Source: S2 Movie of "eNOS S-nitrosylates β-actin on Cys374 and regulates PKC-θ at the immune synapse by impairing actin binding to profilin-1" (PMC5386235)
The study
The authors use human CH7C17 Jurkat T cells that meet superantigen (SEB)-pulsed Raji B cells as antigen-presenting cells. They test whether nitric oxide (NO) made by endothelial nitric oxide synthase (eNOS) affects the organisation of actin and signalling proteins at the immune synapse, the contact between the two cells.

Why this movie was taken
It shows T cells in which eNOS was knocked out with CRISPR/Cas9; S1 Movie is the matching control. Green is LifeAct-EGFP, which labels F-actin in the T cell; red is the NO probe DAR-4M AM, loaded into the T cells. The Raji cells carry no stated label. Single panel: a 3D reconstruction (maximal projection, Imaris) of the synapse region from confocal Z-stacks, inside a drawn white bounding box. The printed clock runs from 0 to 648 s over 37 frames, about 18 s apart; whether 0 s is first contact is not stated. Scale bar 5 µm.

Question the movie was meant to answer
Without eNOS, how are F-actin and the NO signal distributed across the central and peripheral areas of the synapse, and how do they change with time?

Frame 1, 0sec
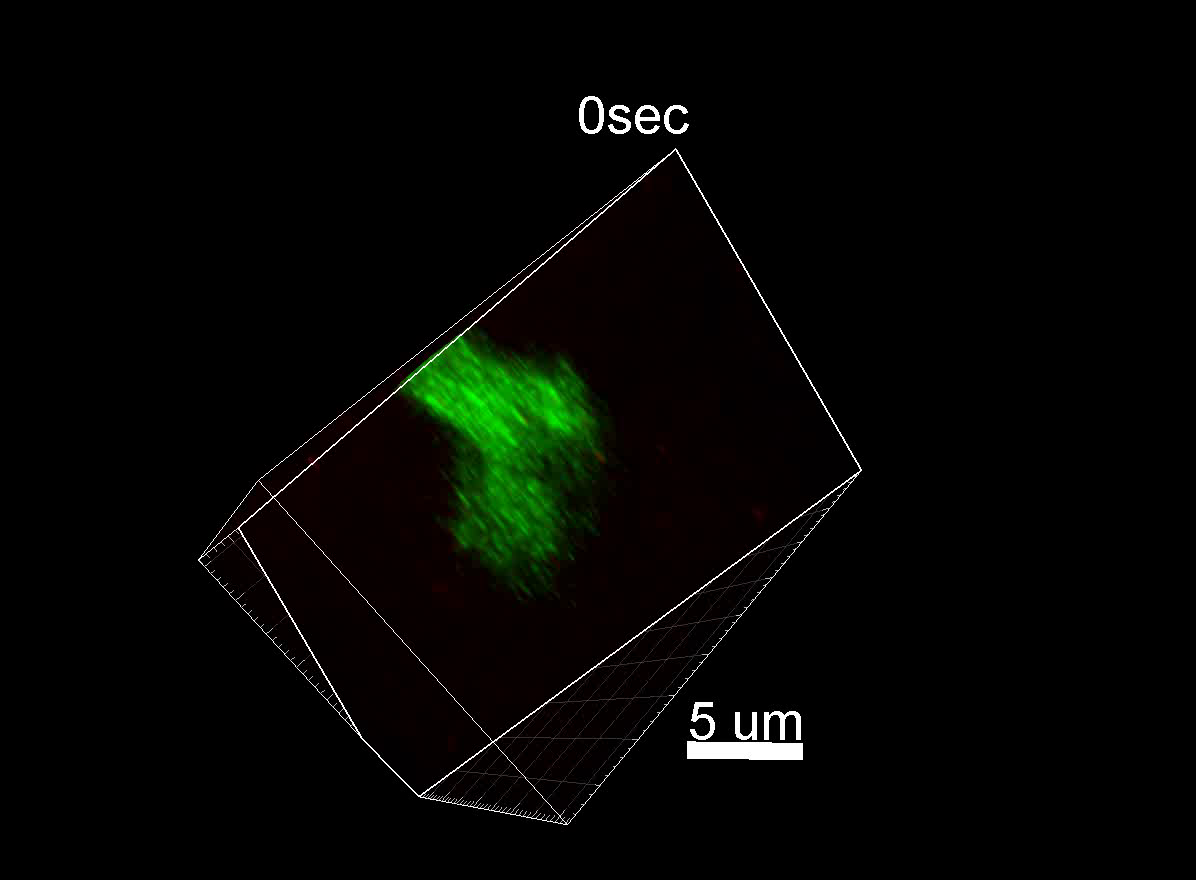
The T cell is gripping a Raji B cell through a synapse. SEB bridges MHC class II on the Raji cell to the T cell receptor, and in T cells generally this triggers Arp2/3-driven actin assembly at the contact edge. The network spreads the contact, then flows inward and carries receptor microclusters with it, while F-actin usually thins at the centre and persists as a peripheral ring. That clearing is thought to help signalling proteins sort and vesicles reach the membrane. In control T cells, eNOS would add NO, which could modify actin or its regulators, for example by S-nitrosylating cysteines. Knocking eNOS out tests whether the actin pattern depends on that source.

At 0 s the T cell already has abundant F-actin in the synapse region, so the response is under way or the contact was made earlier. LifeAct marks an irregular, lobed patch roughly 10 µm across, denser in one lobe and sparser in the other, with no closed ring and no clear actin-poor centre. The parallel streaks probably come from the tilted reconstruction and should not be read as actin bundles. DAR-4M shows only faint scattered specks with no enrichment at the F-actin, consistent with little NO production, though one frame cannot separate that from weak probe loading.

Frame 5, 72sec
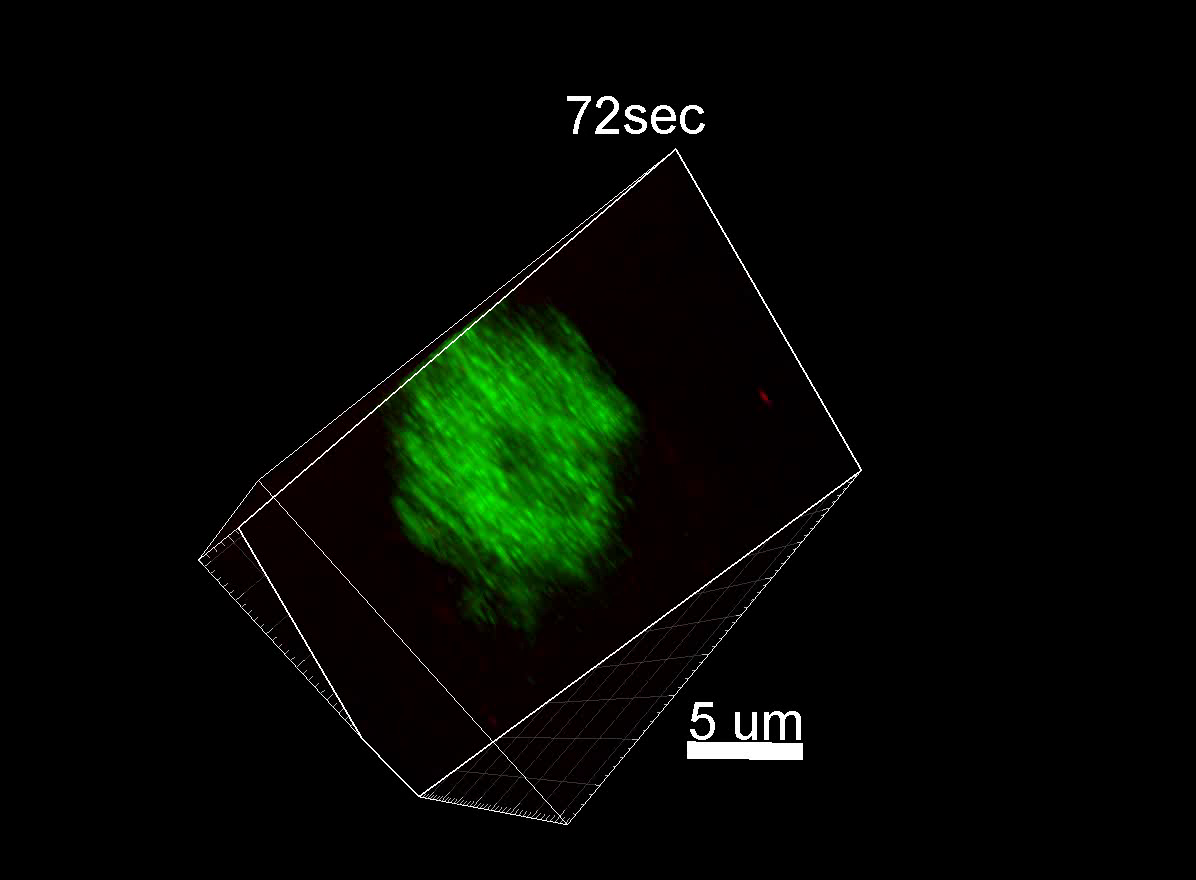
The T cell spreads its contact from a lobed patch into a rounded synapse, probably because receptor signalling through LAT, SLP-76 and Vav is driving WAVE/Arp2/3 actin assembly at its edge. F-actin fills the notches between the lobes, one flank by about 54 s and the other by 72 s. The edge advances roughly 2-3 µm in places, plausible for a polymerising lamellipodium, though a slight tilt of the contact could add to it.

F-actin also begins to thin inside the contact. A broad, off-centre depletion stands out at 54 s beside a dense actin band; by 72 s it is smaller and enclosed by a thick, uneven rim, with a fresh lobe protruding from the edge. Inward flow and central disassembly could open this gap, while assembly partly refills it. This cell can therefore start clearing without eNOS, but the gap is not yet stable. DAR-4M still shows only isolated specks, with no sustained central or peripheral NO enrichment.

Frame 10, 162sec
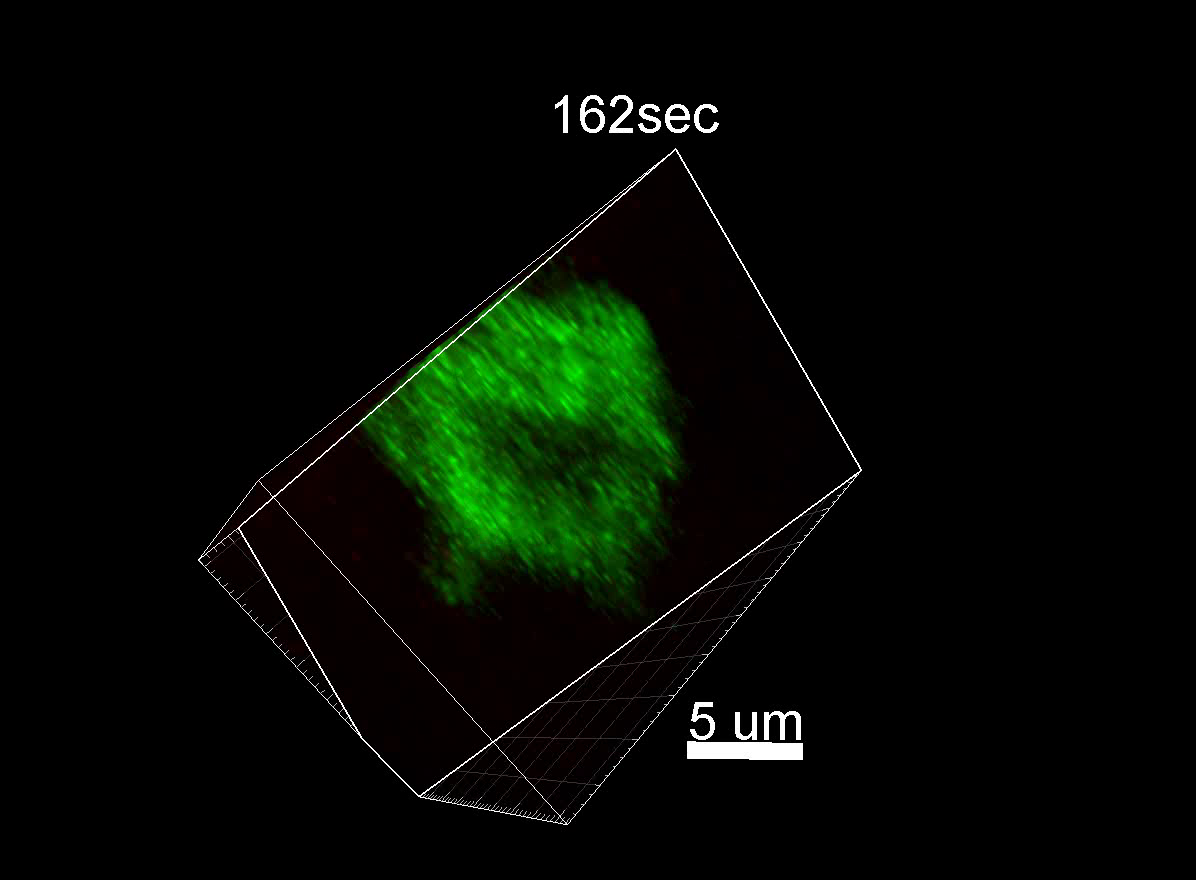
The T cell first loses its early actin gap, then opens a larger one, so clearing without eNOS proceeds in bouts. By 90-108 s F-actin has filled the contact almost evenly, as though assembly outpaced removal, confirming that the first gap was transient. From 126 s an off-centre depletion reappears; it becomes a distinct hole at 144 s and by 162 s an elongated area roughly 4-5 µm long, inside a thick, uneven ring. Inward flow with myosin II contraction and filament disassembly could each drive this, but LifeAct density alone cannot separate them. Weak F-actin remains in the gap.

The T cell also keeps remodelling its edge. One flank extends outward by 90-126 s and then partly withdraws, while two short lobes flank a notch elsewhere at 162 s, probably local Arp2/3-driven protrusions. The box crops one side, so full spreading is uncertain. DAR-4M specks change place between frames and never build up in centre or rim, so this clearing occurs without detectable NO enrichment.

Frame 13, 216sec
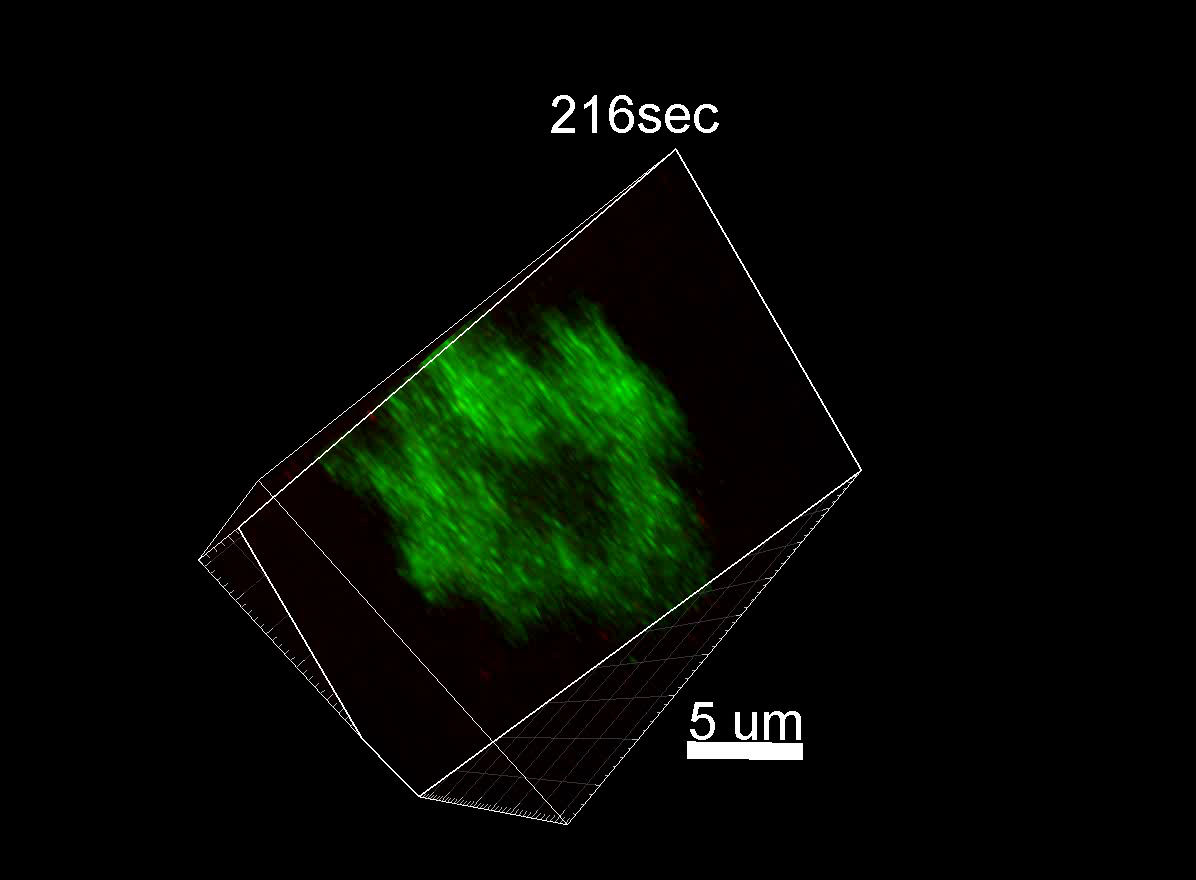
The T cell now holds its clearing open instead of refilling it, so removal of F-actin from the centre is at least keeping pace with assembly. The gap persists in every frame from 162 to 216 s, deeper from 180 s, and by 216 s it has widened to about 6 by 4 µm, with only sparse F-actin left inside. The surrounding F-actin resembles the usual peripheral ring, so this cell can sustain one without eNOS for at least this minute. In the matching control movie the F-actin-poor centre at these times is filled with patches of strong DAR-4M signal; here the clearing forms without it.

The rim itself keeps turning over. The notch between the two lobes fills; a new one bites into another flank at 180 s, nearly reaching the gap, and is rebuilt by 198 s. Between 198 and 216 s another flank advances by about 1.5 µm while a cleft about 1-2 µm deep splits the rim elsewhere, probably local Arp2/3-driven protrusion beside disassembly or retraction. DAR-4M shows a few faint specks, some along the edge at 216 s, but no sustained NO enrichment in rim or centre.

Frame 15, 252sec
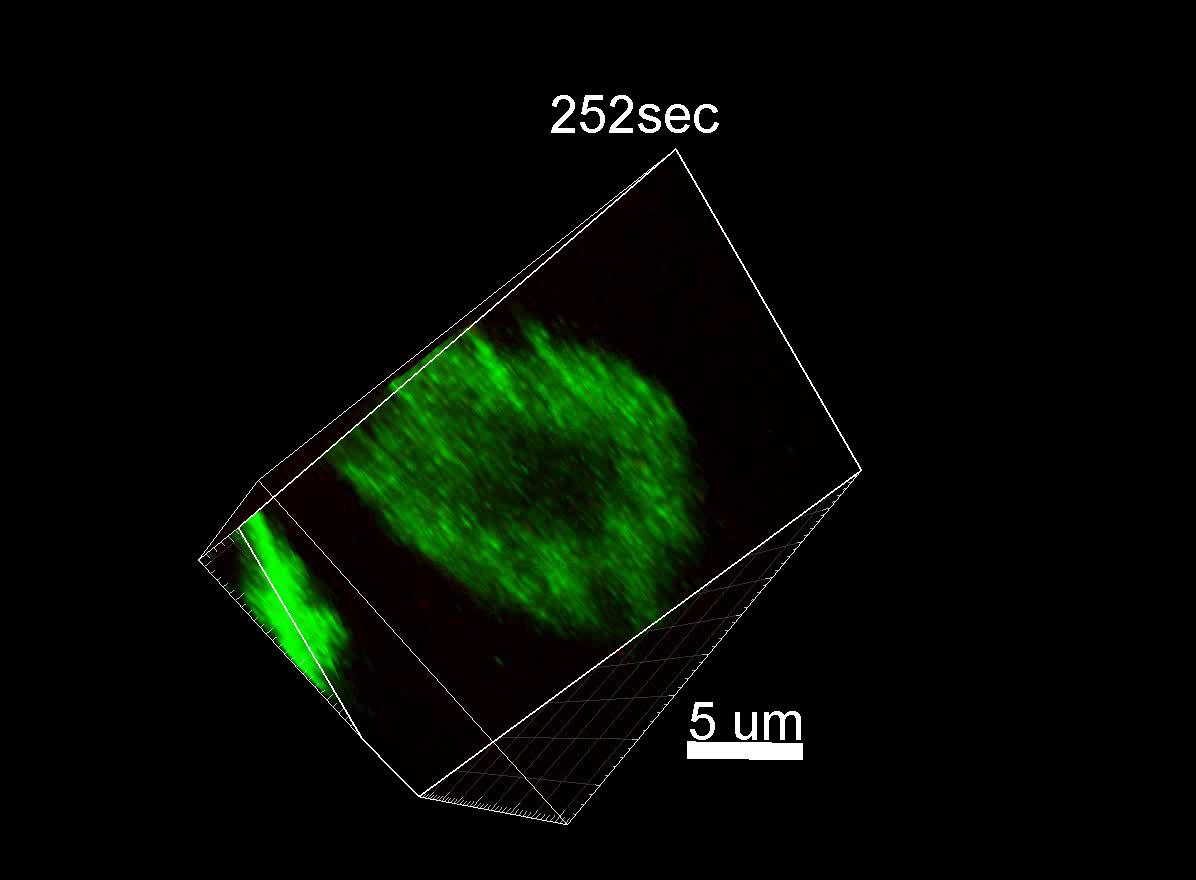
The T cell rounds its synapse into a more regular ring, as protrusion fills the recesses between its lobes. At 234 s one flank still has a notch and a thin spike extends from the rim; by 252 s the spike is gone and that flank is a smooth arc. The cleft elsewhere in the rim closes by 234 s and partly reopens, so local turnover continues. The F-actin-poor area widens to roughly 6 by 4.5 µm with softer borders, and F-actin inside the contact falls by about 15% while the rim keeps its average density and becomes more even. F-actin is therefore being lost from the interior rather than the whole cell simply dimming, as bleaching or a focus drift would do. A distinct clearing has now lasted almost two minutes without eNOS.

A separate, much brighter F-actin mass appears beside the synapse by 234 s and enlarges by 252 s. It is probably a neighbouring LifeAct-expressing T cell entering the volume, though an out-of-plane connection to this cell cannot be excluded. DAR-4M shows no sustained enrichment in either structure.

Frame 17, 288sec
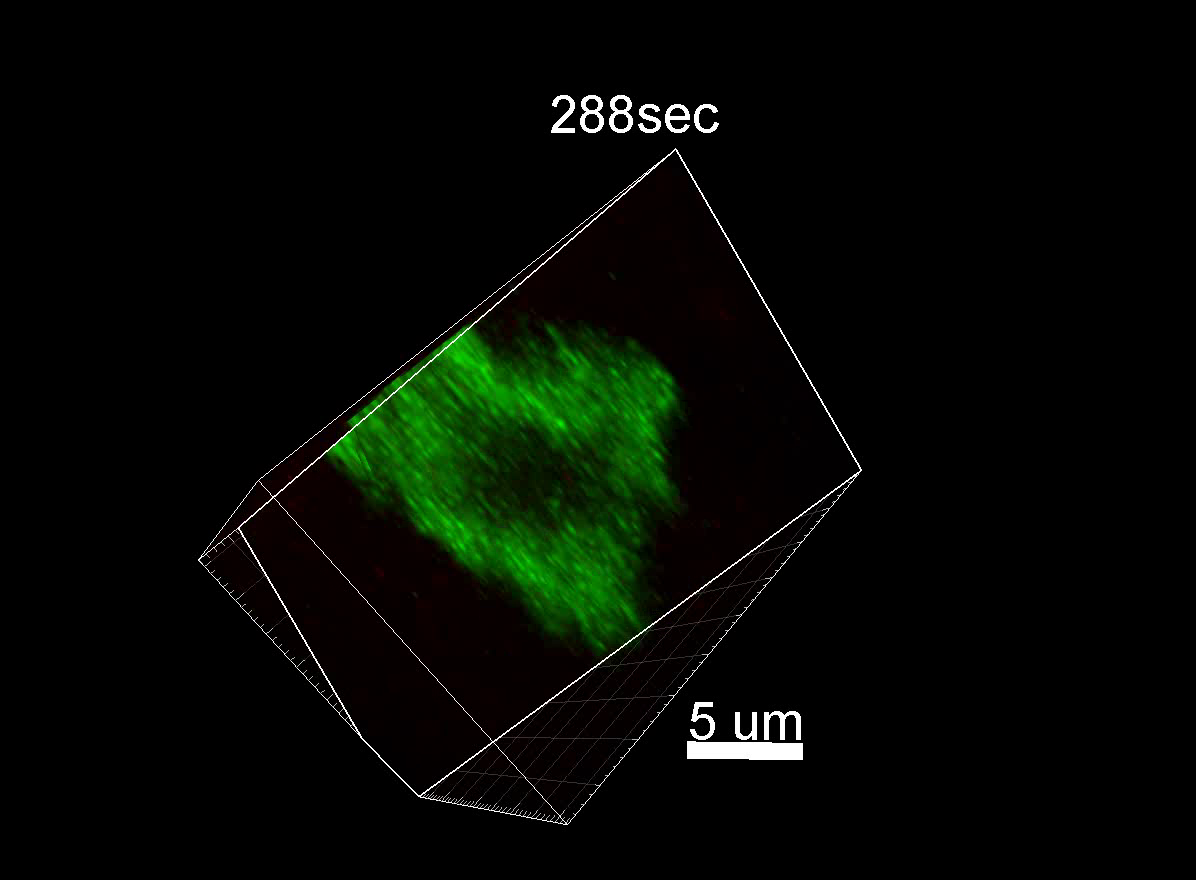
The T cell keeps its central clearing while pulling its round contact back into a lobed shape, so the smooth ring was a brief state. The flank that had just rounded out withdraws by 2-3 µm by 270 s and re-extends about as far by 288 s, while the opposite flank caves in between two lobes, leaving the rim thin there. The cleft in the rim deepens at 270 s, then a dense F-actin band bridges its inner end. Protrusion and retraction are therefore probably controlled locally, with Arp2/3 assembly winning in some sectors and contraction or disassembly in others.

The F-actin-poor area has now persisted for over two minutes without eNOS, at about 6 by 4 µm. The rim keeps nearly the same F-actin density throughout, so the clearing reflects redistribution or local loss and not fading of the LifeAct signal. The bright neighbouring mass shrinks toward the volume's corner and is gone by 288 s, favouring a separate cell moving away. One DAR-4M speck at the edge at 270 s does not persist, so there is still no sustained NO enrichment.

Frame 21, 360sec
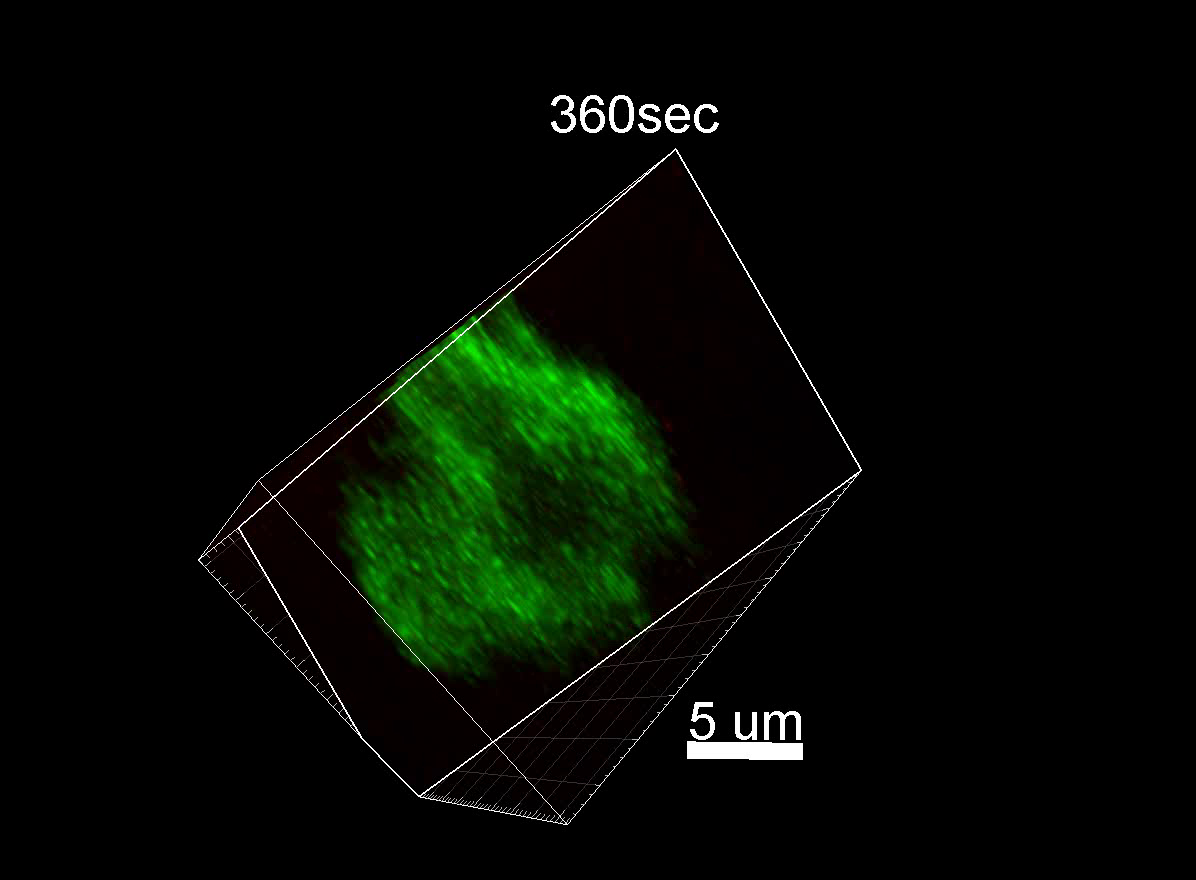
The T cell shifts its contact sideways, advancing one flank and withdrawing the neighbouring sector. A notch cuts into that flank at 306 s. By 324 s the F-actin forms a fairly regular ring around a clearing about 5 µm wide. The flank then pushes out a broad lobe, gaining about 3 µm by 360 s, mostly in the last 18 s at roughly 0.1 µm/s, plausible for Arp2/3-driven spreading. The adjacent lobe pulls back about 2 µm, leaving a new notch. Some whole-cell sliding over the Raji cell could contribute.

The clearing survives but becomes smaller and softer-edged, now well off-centre because F-actin was added mainly on one side. A denser band remains between it and the new lobe, perhaps the old rim behind fresh lamellipodium. On the opposite flank, two lobes merge into a bright F-actin arc. Without eNOS, this cell thus retains clearing but not symmetry. A few DAR-4M specks lie over rim F-actin at 324 s but do not persist.

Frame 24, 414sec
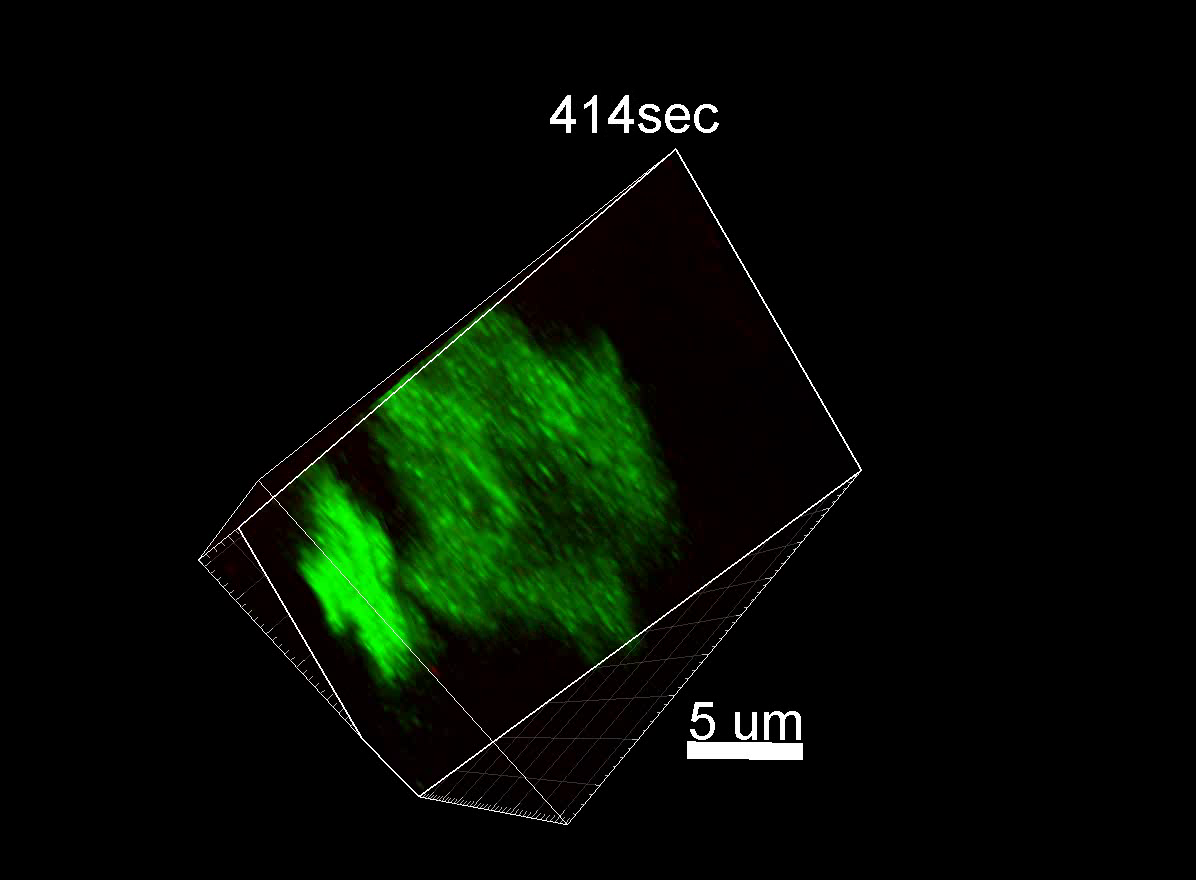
The T cell takes back the lobe it had just pushed out, so that sideways shift was an exploratory protrusion rather than lasting spreading. One side of the lobe has already drawn back by about 2 µm at 378 s while its other side still holds; that side follows, losing about 3 µm by 414 s, probably as local Arp2/3 assembly falls behind contraction or disassembly. Meanwhile the notch beside it narrows to a cleft at 396 s before reopening. With the lobe drawn in, F-actin briefly forms a rounder ring around a clear gap about 4-5 µm wide at 396 s; by 414 s the gap is softer and smaller and the rim more angular. Clearing thus outlasts the lobe without eNOS, but its shape keeps varying.

A very bright F-actin mass about 10 µm long appears beside the retracting flank between 396 and 414 s. That is too sudden for simple edge growth, so a neighbouring LifeAct-expressing cell moving into the volume is more likely, perhaps the earlier one returning. DAR-4M shows only stray specks, none accumulating in the rim or centre.

